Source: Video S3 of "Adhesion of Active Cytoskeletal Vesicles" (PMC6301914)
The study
The authors build cell-sized giant lipid vesicles, with or without an actin cortex anchored to the inside of the membrane and with or without myosin II motors, and study their shape and their adhesion to coated glass. These are synthetic objects; there are no living cells.

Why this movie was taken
It is the cortex-free comparison (membrane without an actin cortex) for the deflation experiments on non-adhering vesicles. Vesicles sit in the lower compartment of a two-level chamber; glucose added to the upper compartment diffuses through a porous membrane and raises the outside osmotic pressure, so that water is drawn out. Single panel, greyscale transmitted light (bright-field or phase contrast, not stated for this movie), no fluorescent marker; the thin line is the vesicle outline. 100 frames; no clock or scale bar is visible in the supplied frames, and frame interval and pixel size are not given.

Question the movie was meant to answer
What does the outline of a vesicle without an actin cortex do over time under hypertonic osmotic stress?

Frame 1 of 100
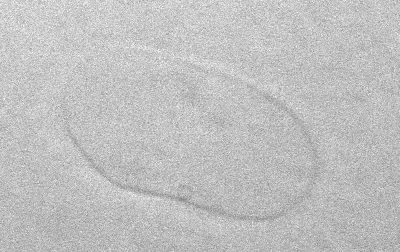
The system is a giant vesicle: a single closed lipid membrane, probably one bilayer, around a watery interior, with no actin cortex beneath it and no motors. Water crosses such a bilayer readily and sugars hardly at all, so glucose arriving from the upper compartment should draw water out and shrink the volume. Membrane area stays nearly fixed because lipids resist stretching, so volume loss leaves spare area. Bending a fluid bilayer costs only some tens of thermal energies, and it has almost no shear resistance, so that spare area should appear as smooth shape changes and thermal undulations. A cortex would add shear elasticity and bending stiffness; this vesicle shows what the membrane does without it.

The vesicle already holds more membrane than its volume needs. A tense vesicle would be round, but this one is elongated, roughly twice as long as wide, with a rounded end and one flank flattened to slightly concave. Deflation has probably begun, although the vesicle may have been floppy from the start. The outline is smooth, without sharp folds or buds, as expected for a fluid membrane. A small faint ring sits against the inner side of the concave flank, possibly a small vesicle or inward bud. One frame cannot show whether the outline fluctuates.

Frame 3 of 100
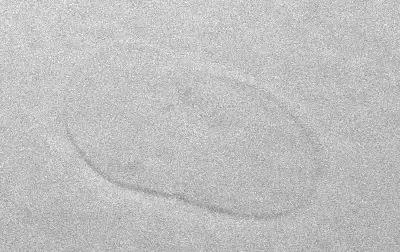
The vesicle has kept its volume, as far as the outline can show: its length, width and flattened flank are nearly unchanged, so any water loss over these two frame steps is too small to see. The small differences along its edge are within what a slack bilayer would do through thermal undulation, but three frames cannot separate that from drift.

The clearest change is in how the membrane meets the focal plane. The rounded end and the opposite flank, sharp at first, have faded, and part of that flank now appears as a bright fringe, while the flattened flank stays crisp. That part of the membrane has probably moved slightly in height, by tilting or undulating, because defocus can reverse edge contrast without any sideways movement.

The faint ring inside the flattened flank has almost disappeared, leaving a slight irregularity in the outline. It may have moved out of focus, and its identity remains open.

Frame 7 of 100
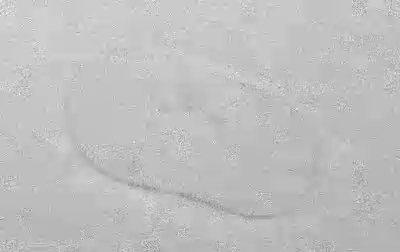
The slack bilayer is gently rearranging its shape while showing no measurable loss of volume. Its concave flank is nearly straight in the middle early in the interval, then settles into a shallow S, with the inward bend now nearer the narrower end. The displacement is small and the bend stays long and smooth, as expected of a fluid membrane with spare area, where bending is cheap and no cortex resists shear. Thermal undulation is the likeliest cause. A slow shape change driven by water loss, or slight rotation of the vesicle, is also possible.

The vesicle's length and width hold to within the uncertainty of its edge, so deflation is not yet resolved. The narrower end sharpened and then faded again, so its loss of contrast is not a one-way tilt. The latest fading of both ends and the far flank partly reflects image compression and should not be read as membrane movement. The irregularity left by the faint ring is no longer distinguishable.

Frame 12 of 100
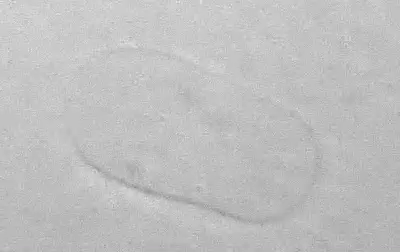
The slack bilayer continues to drift between nearly equivalent shapes, and its volume shows no resolvable loss. The inward bend near the narrower end relaxes over several frames, and the flank shifts outward by about 2% of the vesicle's length, leaving a long side that is straighter but still faintly concave. Such partial reversal suggests that the S-bend was fluctuating and was not the start of an invagination that steady water loss could favour. Slow wavelength-scale bending like this fits thermal undulation slowed by the surrounding fluid, although a slight roll of the vesicle could also straighten its profile.

The narrower end and much of the far flank can be followed again, while part of the broad end has faded. Some of this recovery comes from better image quality, but a small change in tilt or height may contribute. A small dark body stands out inside the flank toward the broad end. It lies about a fifth of the vesicle's length from where the ring was and was already faintly there in the first frames, so it is probably a separate object. A much fainter spot closer to the ring's place could be the ring itself. Overall length and width are essentially unchanged.

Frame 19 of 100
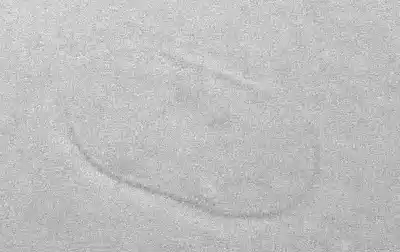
The slack bilayer is still passing bends along its surface without losing measurable volume. The inward bend near the narrower end deepens again at once, to about 1% of the vesicle's length, holds for a few frames, then eases and is shallow by the end of the interval. Renewed deepening at the same place supports fluctuation of a floppy membrane. It also suggests a long-lived bend in this region, since the flank has been at least slightly concave so far.

The narrower end becomes blunter: its lower edge draws in by 1-2%, while the adjoining stretch of the far flank appears to move outward by a similar amount. That pairing would keep the enclosed volume almost constant, with the interior fluid moved around rather than lost, although a small roll of the vesicle could look similar. The top of the broad end sharpens, then fades as part of the far flank sharpens, so tilt or height change is probably contributing. The dark body inside the flank dims partway through and is visible again at the end, probably by moving in height. Overall length is essentially unchanged, so deflation remains unresolved.

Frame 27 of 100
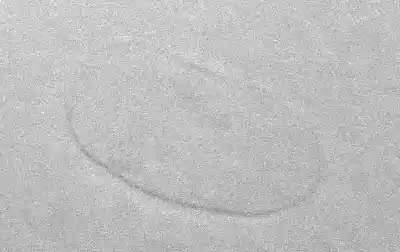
The slack bilayer reverses its bend again, and this time goes further: the flank that had been concave or straight now bows gently outward along its whole length. The shoulder where this flank met the adjoining curve persists at first, softens partway through the interval, briefly straightens again, then gives way to one smooth arc. The outward shift is only about 1-2% of the vesicle's length. This uneven path fits a long-wavelength fluctuation in a membrane with no cortex to hold its shape, though a small roll could also change the profile.

The new convexity weakens the idea that an inward bend here belongs to the mean shape. It also argues against simple progressive buckling from deflation, but does not rule out water loss, because displaced fluid could be accommodated elsewhere. Length and the traceable far flank are nearly unchanged. The end nearer the former bend fades while the opposite end sharpens, probably through tilt or height change, so enclosed volume remains unresolved.

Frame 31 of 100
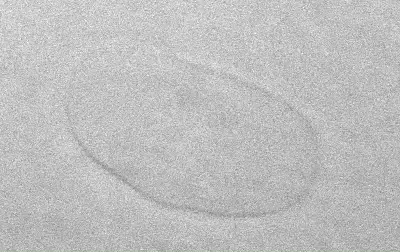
The slack bilayer keeps moving its spare area along the flank, so the smooth outward bow of the previous note did not last. The middle of that flank moves further out in small steps, by about 2% of the vesicle's length in total, while the stretch toward the broad end draws in slightly partway through and straightens. The flank is again straight on one side of a rounded shoulder. Neighbouring stretches that shift unequally, or in opposite directions, suggest a long bending mode, probably thermal, rather than the whole vesicle drifting; a small roll could still contribute.

The far flank, now traceable as a long, nearly smooth arc, has barely moved, so the vesicle is about 1% of its length wider across the middle. The narrower end draws in by roughly 1% along its lower side. Widening with slight shortening fits interior fluid pushed from the ends into the middle. Part of the far flank's recovery is better image quality, but the narrower end had begun sharpening a frame earlier, so its height or tilt probably changed too. The visible cross-section has not shrunk, and no fold or bud has appeared, but a single cross-section cannot exclude modest water loss.

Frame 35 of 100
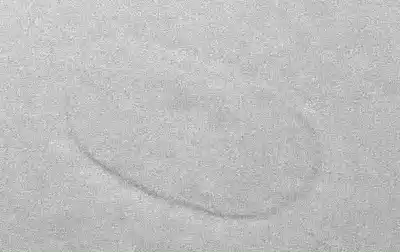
The slack bilayer moves its bend along the flank without shrinking in any resolvable way. The rounded shoulder described in the last note draws inward steadily from the start of the interval, by about 2% of the vesicle's length in all. The flank becomes one longer, nearly straight side, and its sharpest curvature now lies closer to the narrower end. The stretch toward the broad end hardly moves, so this is local bending rather than drift of the whole vesicle, although a small roll remains possible.

Because the membrane moves gradually and stays smooth, a long-wavelength thermal mode slowed by the surrounding fluid is the likeliest cause. With no cortex to give it shear elasticity, the shoulder has little to hold it in place. Its retreat undoes part of the recent outward shift and gives no sign of steady buckling.

The narrower end keeps its position where visible. Most of the far flank is now lost, at least partly to image compression, so displaced fluid or modest water loss cannot be assessed there.

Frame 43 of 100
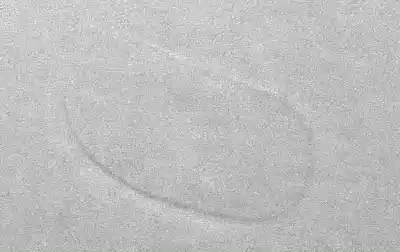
The slack bilayer now redistributes its bulge at the narrower end, which draws back by about 2% of the vesicle's length over the first half of the interval, then holds there and stays blunter. The broad end shifts slightly the same way, so part of this is drift of the whole vesicle, but the narrower end moves further, leaving the outline about 1.5-2% shorter. This is a clear change in length.

The vesicle seems to widen after it shortens. The shoulder beside the narrower end stays put at first, then moves outward within about two frames, by nearly 2% of the vesicle's length. The far flank is visible again in part as a bright fringe, but too faintly to show whether it moves out as well. Interior fluid has therefore probably been pushed from the end into this shoulder by a long bending mode, with little volume lost. Simple osmotic shrinkage would not explain the bulge, though tilt or roll could produce a similar profile, and modest water loss remains possible. The membrane still forms no fold or bud.

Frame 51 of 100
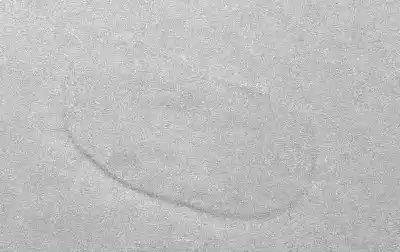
The slack bilayer partly reverses its last deformation. The outline lengthens by roughly 1-1.5%, with the narrower and broad ends each moving out by up to 1%, while the shoulders on either side of the narrower end draw in and the blunt end becomes rounder. The far shoulder rounds off over the first half of the interval and the near shoulder retreats mainly later, each by about 1%. Lengthening paired with narrowing at the shoulders is what a long bending mode should do when interior fluid moves back along the axis. The earlier shortening was therefore probably a fluctuation and not a step of deflation, though roll could mimic both.

The middle of the near flank also moves in by less than 1%, leaving a side that is almost straight, with at most a very weak S-bend, through the later frames. It does not deepen into a fold. Both flanks draw in where they can be traced, so slight water loss is possible, but the rest of the far flank fades and volume stays unresolved.

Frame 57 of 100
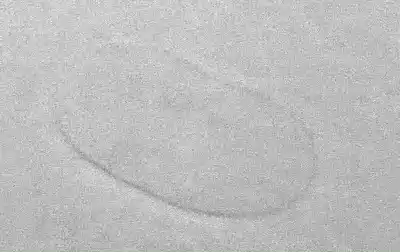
The slack bilayer shifts its bend along the near flank again, and volume loss is still not resolved. The weak S-bend deepens briefly toward the narrower end, flattens into a nearly straight side, then gives way to an outward bulge in the half toward the narrower end, about 1% of the vesicle's length. The half toward the broad end first moves out slightly, then draws back and straightens. Neighbouring stretches moving in opposite directions fit a slow thermal bending mode carrying interior fluid along the vesicle, although a small roll could contribute.

The lower part of the broad end moves outward by about 2% while the narrower end nearly holds its place, so this end gains room. The far flank, traceable again partly through better image quality, is faintly concave, by about 1%, roughly opposite the straightened near flank. This may hint at a shallow waist, a shape a floppy elongated vesicle could adopt as it deflates, but it is too slight to count as evidence of water loss.

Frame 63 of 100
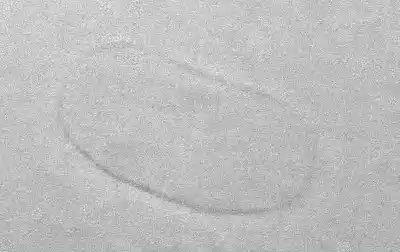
The slack bilayer briefly bends on a shorter scale than in most earlier episodes, then smooths out. Over the first half of the interval, the bulge on the near flank flattens into a short facet beside the narrower end, bounded by two tighter but still rounded corners. The rest of that flank straightens or dips slightly, while the far flank dips more clearly. The corners then soften over the last two frames or so, and most of the near flank draws in by roughly 1.5% of the vesicle's length, leaving one gentle convex arc and a slightly narrower middle.

The shallow waist suggested in the last note therefore becomes one-sided: the near side has relaxed to convex, while the far flank keeps a dip of about 1%. The dip is shallower than at mid-interval, which favours superposed thermal bending modes over progressive osmotic constriction, though roll could contribute. Bending elasticity probably smooths the corners, since tight curvature costs more energy. Overall length is essentially unchanged, so modest water loss remains possible but unresolved.

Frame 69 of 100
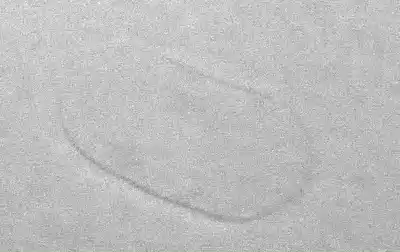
The slack bilayer first keeps its shallow, mostly one-sided waist, then moves the deformation to one end. Over the first two frames the near flank becomes nearly straight to barely dipped, while the far flank stays concave by about 1%. The near side then becomes convex again, and the far dip persists through the interval at about the same depth. It is therefore neither relaxing nor ratcheting inward as a constriction driven by water loss would.

The larger change comes later: the shoulder where the near flank turns into one end pushes outward by nearly 3% of the vesicle's length, about half of it in the last two frames, and curves more tightly, while the tip beyond it draws in by roughly 1% and flattens. The middle of the near flank and the opposite end move by less than 1%. Interior fluid has probably shifted toward the bulging shoulder, with no cortex to oppose this local reshaping, though a small roll could contribute.

The corner stays rounded, and no bud or fold forms. Outward and inward shifts partly offset each other, so volume loss remains unresolved.

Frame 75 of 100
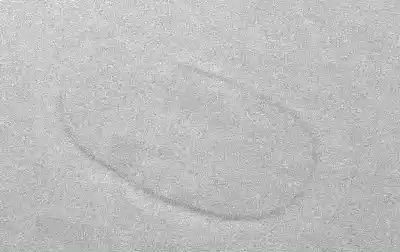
The slack bilayer partly undoes its last deformation, lengthening again without measurable volume loss. The tip beyond the bulging shoulder first pushes out on its upper side, within three or four frames, and then on its lower side, which had continued to draw in for two frames; each part recovers by about 1% of the vesicle's length. The bulging shoulder persists at first and then loosens only slightly into a broader curve. Recovery of the tip favours a reversible bending mode over a lasting step of deflation.

Early in the interval the near flank takes a brief, shallow S-bend toward its other end. The shoulder there then draws in more gradually, by about 1%, while the middle of the flank scarcely moves, leaving this stretch nearly straight to faintly concave. The far flank loses most of its dip and becomes gently convex where it meets the recovered tip. Interior fluid has probably shifted toward that tip, its room supplied by the retreating shoulder, although a small roll could produce similar changes.

Almost no waist remains, and no bud or fold forms, so the spare membrane is still held in smooth, long bends. Modest water loss cannot be excluded.

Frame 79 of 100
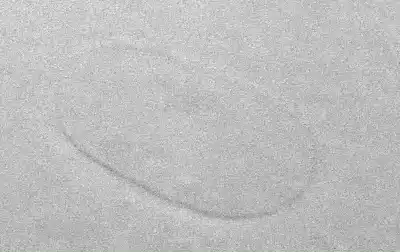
The slack bilayer pauses near one shape: its spare area is still held in long, smooth bends, and volume loss stays unresolved. The recovered tip and the neighbouring shoulder hold their positions to within about 0.6% of the vesicle's length, so the lengthening described in the last note persists for these few frames.

The main in-plane change is at the opposite end and close to the limit of what can be followed. The near flank's shoulder there draws in slightly more at first, then moves back out by about 1% of the vesicle's length, and the rounded end beside it also moves out by about 1%. The middle of the flank stays put, leaving that stretch straighter. This partly reverses the shoulder's earlier retreat, as a thermal bending mode would, though a small roll is possible.

The sharpest part of the far flank moves from beside the recovered tip toward the opposite end, and the tip itself fades. The membrane has probably tilted or undulated in height, although varying image quality contributes. No fold or bud appears, but modest water loss could be hidden out of plane.

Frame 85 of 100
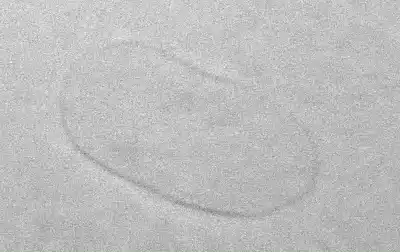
The slack bilayer bends its far flank inward again, re-forming a shallow, mostly one-sided waist without resolvable volume loss. The far flank, traceable again after the first frame, runs almost straight at first, then dips between the rounded end opposite the recovered tip and its own middle. The dip reaches 1.5-2% of the vesicle's length and eases slightly in the last frame. The near flank's shoulder beside the recovered tip draws in by about 1%, mostly early, but that flank stays straight to convex. Partway through, a slightly tighter corner interrupts it, then softens.

The rounded end also draws in by about 1% over the first few frames, and the lower side of the recovered tip moves out by about as much at the end, so a small slide or roll of the vesicle accompanies the bending. The absence of a waist a few notes ago was therefore temporary. Its return at similar depth suggests a low-energy shape that the cortex-free membrane revisits by thermal bending, not a steadily tightening constriction. Inward shifts without visible lengthening could accompany slight water loss, but out-of-plane bulging could hold the same fluid.

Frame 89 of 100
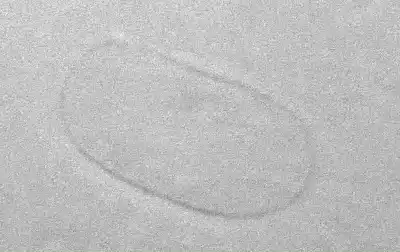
The slack bilayer now moves its deformation toward the recovered tip, with no resolvable loss of volume. The lower side of that tip draws in by about 2% of the vesicle's length within the first two or three frames, undoing its latest outward shift, while the opposite end holds its position, so the outline shortens slightly. Over the last two frames the far flank can be followed all the way to the tip. The shoulder there may bow outward, but by less than 1%. Meanwhile the middle of the near flank moves out by up to 1%, so interior fluid has probably been pushed from the retreating tip into the flanks, although roll or a height change could also alter the profile and bring the shoulder into focus.

The dip on the far flank persists but becomes shallower, now meeting the convex shoulder to form a shallow S. The waist recorded in the last note is therefore one-sided and not deepening. Smooth opposing bends without a fold or bud still favour a slow thermal mode in a cortex-free membrane, though modest water loss could accompany it.

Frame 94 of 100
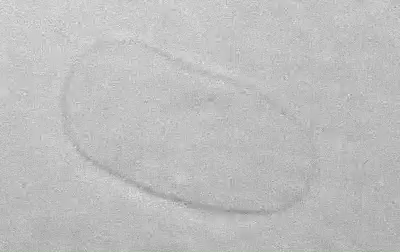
The slack bilayer shifts its deformation around the recovered tip: the near flank draws in beside it while the lower side of the tip bulges slightly, again with no resolvable volume loss. First a shallow inward bend appears in the middle of the near flank, about 0.5% of the vesicle's length deep, with the membrane beside it still convex. It changes position and depth from frame to frame. The flank's lowest stretch then retreats by about 1.5%, mostly in the final frame, and becomes nearly straight. The adjoining corner moves outward by about 1% and tightens, yet stays rounded. Interior fluid has probably been displaced into this corner by a bending mode faster than most earlier ones, although a small roll could turn the same profile into view.

The far flank's shoulder beside the tip draws in by about 1%, while its dip keeps a depth of about 1%. With the near flank briefly concave as well, the vesicle shows a weak two-sided waist for a few frames, and it does not tighten. Both ends keep their positions within about 1%. The opposite end becomes easier to trace, probably through focus or image quality. Spare area still sits in smooth bends, without folds or buds, and modest water loss remains possible.

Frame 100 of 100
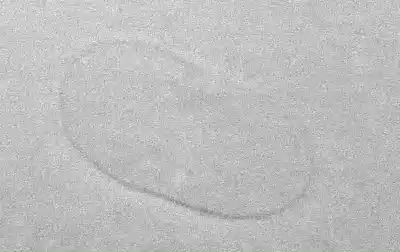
The slack bilayer reverses its last deformation. The near flank's lowest stretch, which had retreated beside the tip, pushes back out by about 2% of the vesicle's length within three frames, and then holds. The stretch toward the opposite end also moves out, by about 1%, while the middle between them first moves out and then lags. The flank therefore ends as a very shallow S-bend, about 0.4% deep. Both ends stay within about 1%, and the far flank shows no matching retreat where it can be followed, so the vesicle becomes about 1% of its length wider. Interior fluid has probably come from above or below the focal plane through a slow thermal bending mode, though roll could look similar.

Much of the far flank fades at the end, partly from image quality, so volume is still unresolved. Across the movie, this cortex-free membrane has held its spare area in smooth, reversible bends, with no lasting fold or bud visible. That fits a fluid bilayer without shear elasticity, but the outline alone does not show how much water was lost under the glucose stress.

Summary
The system is a cell-sized lipid vesicle without a cortex. Water crosses its membrane readily and sugars hardly do, so outside glucose should draw water out while membrane area stays nearly fixed. A fluid bilayer resists stretching but bends cheaply, so the spare area should appear as bends and undulations. At frame 1 the vesicle is already slack, about 1.9 times as long as wide, with a dip in its near flank. The dip varies but lasts about 18 frames, deepest around frame 6 (about 1.4% of the vesicle's length), and has become an outward bow by frame 27. The middle is widest near frames 31-33. The narrower end then draws in by about 2% (frames 34-39) and largely stays there, while the broad end moves out by 3-4% (frames 33-60), so the outline shifts along its axis with little net change in length. From about frame 57 the far flank, first gently convex, often carries a shallow dip of about 1%, nearly absent at 74-75 and 80 and deepest in the well-traced frames near 84. A shoulder bulges by nearly 3% by frame 69 and relaxes only partly by 75. The middle is about 2% of the length narrower at frames 63-93 than at 31-33, then partly widens again by 97. These are probably thermal bending modes, though tilt or roll may contribute.

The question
The outline stays smooth, closed and elongated, and it undulates slowly, mostly by 1-3% of the vesicle's length. No lasting fold, bud or tube is visible. Length stays within about 3% and the cross-section's area shows no trend (under 1% over the movie, with about 1% scatter), so progressive deflation is not seen. The movie answers the question in part: the membrane is clearly floppy and reshapes smoothly. In the paper's companion deflation movie, probably of cortex-bearing vesicles, the rounder outlines instead acquire kinks and short-scale folds that remain for many frames. The vesicle here was slack from the start, the far flank often fades, and a cross-section cannot give volume. With no visible time of glucose arrival and no pre-stress frames, the undulations cannot be attributed to osmotic stress.

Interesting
First, concavity changes sides: the near flank is dipped in frames 1-19, whereas later the far flank carries most of the dip and the near flank dips only briefly and by about 0.6% or less (such as frames 52, 71, 91, 93 and 100). A slow bending of the whole long axis, or roll of a fixed curved shape, could do this. The change of side is fairly certain, the cause is not. Three-dimensional imaging with contour mode analysis over a known time base could decide.

Second, neighbouring stretches often move in opposite directions, as when a shoulder bulges while the tip beside it draws in (frames 63-69, partly reversed by 75). This could be interior fluid displaced by coupled bending modes. I am moderately confident. Tracer beads inside, or slower relaxation in a more viscous interior, would test it.

Third, spare area stays in long bends and no bud or tube appears. Leaflet or sugar asymmetry can give bilayers a preferred curvature, and some charged vesicles deflated in glucose store excess area in inward tubes thinner than 200 nm, while the same kind of vesicle after a day's storage can be merely floppy [PMC6081385]. Their absence here could mean low preferred curvature or too little deflation, though such thin tubes would be missed in this contrast. Confidence is low. Labelled membrane, with stepwise deflation in different sugars, would test this.

